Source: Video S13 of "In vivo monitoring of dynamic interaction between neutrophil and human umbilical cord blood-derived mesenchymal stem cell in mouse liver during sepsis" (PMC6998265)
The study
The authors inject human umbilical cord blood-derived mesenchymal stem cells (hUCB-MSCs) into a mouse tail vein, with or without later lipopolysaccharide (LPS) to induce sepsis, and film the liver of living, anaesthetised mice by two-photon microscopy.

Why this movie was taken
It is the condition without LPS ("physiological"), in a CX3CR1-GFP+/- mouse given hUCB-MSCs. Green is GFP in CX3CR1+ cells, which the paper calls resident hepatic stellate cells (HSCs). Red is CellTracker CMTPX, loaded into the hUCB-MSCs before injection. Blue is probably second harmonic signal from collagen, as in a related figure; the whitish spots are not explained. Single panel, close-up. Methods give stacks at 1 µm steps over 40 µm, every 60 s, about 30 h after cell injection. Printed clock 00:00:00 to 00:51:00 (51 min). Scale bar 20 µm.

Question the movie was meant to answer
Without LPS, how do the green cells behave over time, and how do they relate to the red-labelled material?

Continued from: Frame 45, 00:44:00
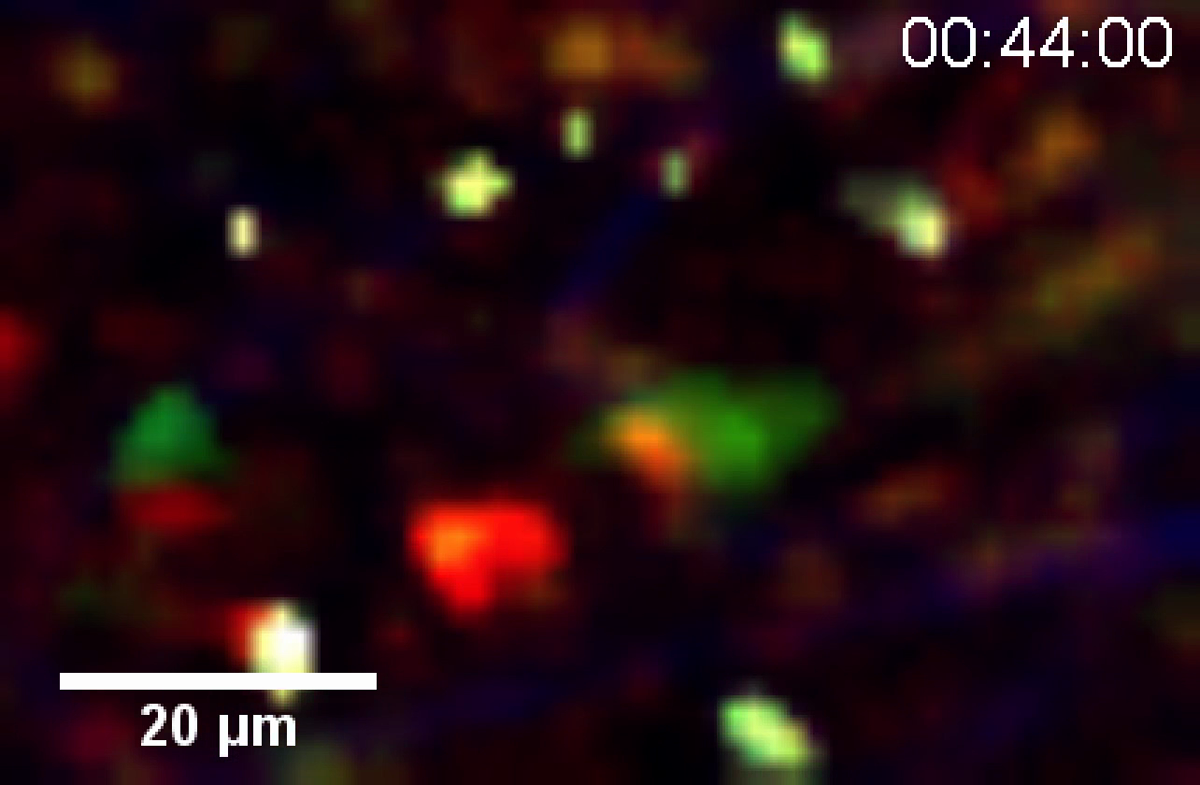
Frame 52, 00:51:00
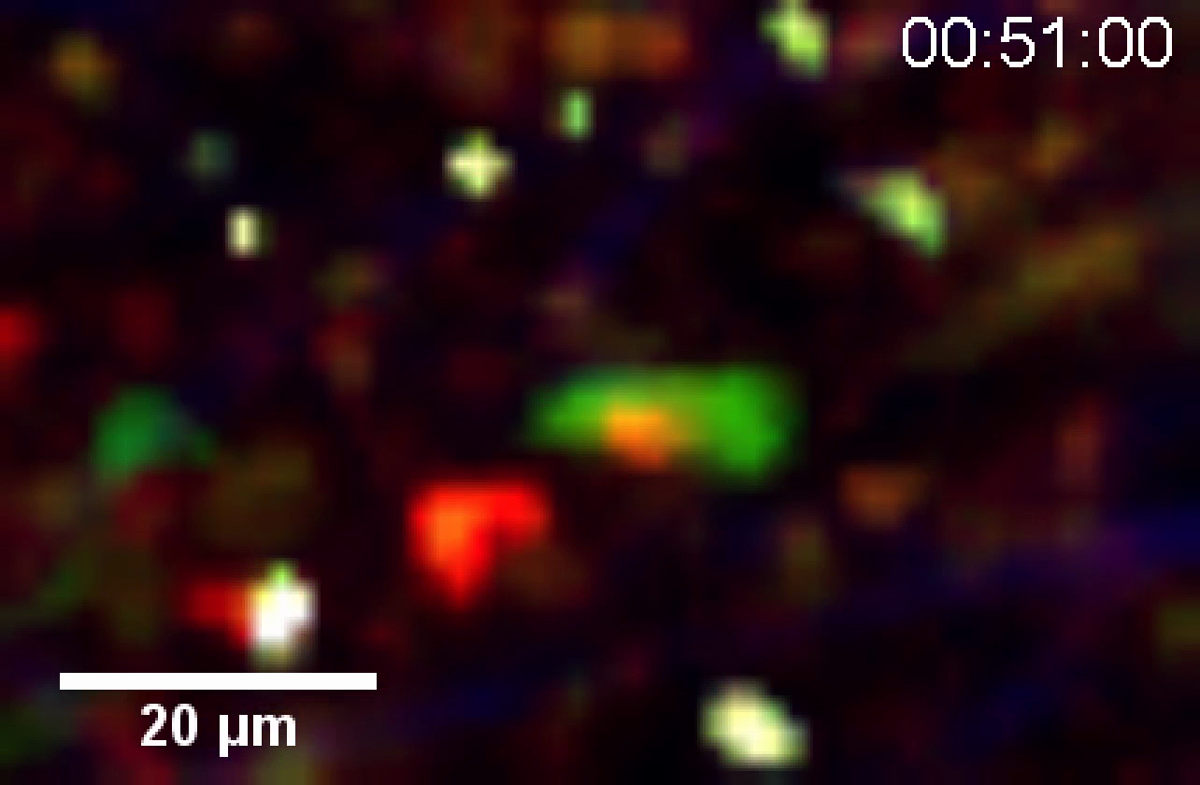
The cargo-carrying GFP+ cell re-extends its old rear instead of continuing forward. At minute 45 its GFP halves and separates from the CMTPX, but by minute 46 GFP again reaches past the cargo on the rear side. The third GFP+ cell, the granules and the large MSC-derived piece keep their brightness at minute 45, so this dip belongs to the carrier, which probably thinned or left the focal depth for a moment. The cell ends about 17 µm long, with the rear about 3 µm farther back and the front withdrawn 1–2 µm after allowing for drift. The rear retraction in my last note was therefore brief, or partly a thin rear lost from focus. Actin-driven extension at one end and contraction at the other probably redistribute the cytoplasm.

The CMTPX load stays almost fixed relative to the large MSC-derived piece, so the cell reshapes around it. GFP now flanks it on both sides, again favouring internalised cargo over loose attachment, though it still lies near the cell's lower margin.

The third GFP+ cell stays put and gains no visible CMTPX from the piece it abuts. A small GFP+ spot returns at minutes 49–51 near where its strand ended, without a visible link to the body. Over 51 minutes without LPS, the GFP+ cells ranged from crawling to nearly stationary, with one apparent carrier and no visible new uptake, fitting mobile phagocytes better than anchored stellate cells.

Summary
Liver sinusoids let motile GFP+ cells move past material left by injected MSCs. At minute 0 the main GFP+ cell already overlapped CMTPX signal, probably engulfed or attached MSC material. It shuffled until minute 7, crawled about 7 µm between minutes 8 and 13, briefly probed backward near minute 21, then pulled in its rear by minute 25. It paused and probed until minute 37, shortened near minute 44 and re-extended by minute 51. It ended roughly 11 µm along after allowing for about 3 µm of tissue drift. Actin-driven protrusion and myosin contraction probably powered these changes. The CMTPX load travelled with it throughout.

One GFP+ cell crawled out of the field by minute 4. Another, possibly the same cell returning, entered at minute 7, paused, then left by minute 30 at up to 6 µm per minute. A third, faintly visible from minute 3, stayed in one area and sent a brief thin strand along a CMTPX+ piece at minutes 41–43. The large MSC-derived piece moved only with the tissue.

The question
The movie answers partly. Without LPS, GFP+ cells range from crawling to nearly stationary. One carries CMTPX-labelled material over many micrometres, which rules out chance overlap with a fixed fragment and favours internalised or attached cargo. Uptake itself is not seen, because the overlap precedes the movie, and internalisation is unproven, because the signals partly separate near minutes 44–45.

The large piece attracts no visible contact. The third cell abuts a dim CMTPX+ piece that came into view from minute 28, a different object from the smaller piece present from the start, and takes up none visibly.

The companion movies put this in context. In the wide view of MSC-only liver (Video S22) many GFP+ cells barely move over 30 minutes, and the cells the authors present as stellate (Video S18) are mostly stationary, some of them branched. Without MSCs (Video S19) small GFP+ cells already crawl tens of micrometres, so crawling needs no MSC. Under LPS (Video S14) a large branched GFP+ cell with CMTPX signal keeps its place. The carrier here resembles the mobile class, which in another liver study was mostly monocytes and macrophages (PMC10945343). One chosen cell per condition cannot show that LPS causes the difference.

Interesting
First, the carrier reverses and pauses, while a GFP+ cell without visible cargo moves through and leaves. A load might hinder migration, but the third cell has no visible load and barely moves, so different cell types are at least as likely. Confidence is low, with one carrier. Tracking many loaded and unloaded cells, with markers for monocytes, Kupffer cells and stellate cells, would test this.

Second, the large MSC-derived piece remains for 51 minutes within micrometres of a motile GFP+ cell without visible engagement. It may lie behind the vessel wall, lack "eat-me" signals or still be a living MSC, although in other mice no living MSCs were recovered from the liver after intravenous infusion (PMC3458305). I am fairly sure that no contact is visible, but unsure why. Vessel labelling, annexin V and separate optical slices would distinguish these.

Third, the carrier's body follows a nearly straight line, and its polarity switches along that axis. The sinusoid could be confining it, or it could be following a matrix track. Confidence is moderate for the path and low for the cause. Its crawling, about 1–2 µm per minute at best when sustained, is slower than the 9–17 µm per minute of patrolling monocytes in other small vessels (PMC5742122). Labelling the endothelium and blood flow would show the track, and blocking LFA-1, which patrolling monocytes need elsewhere (PMC5742122), would test adhesion.

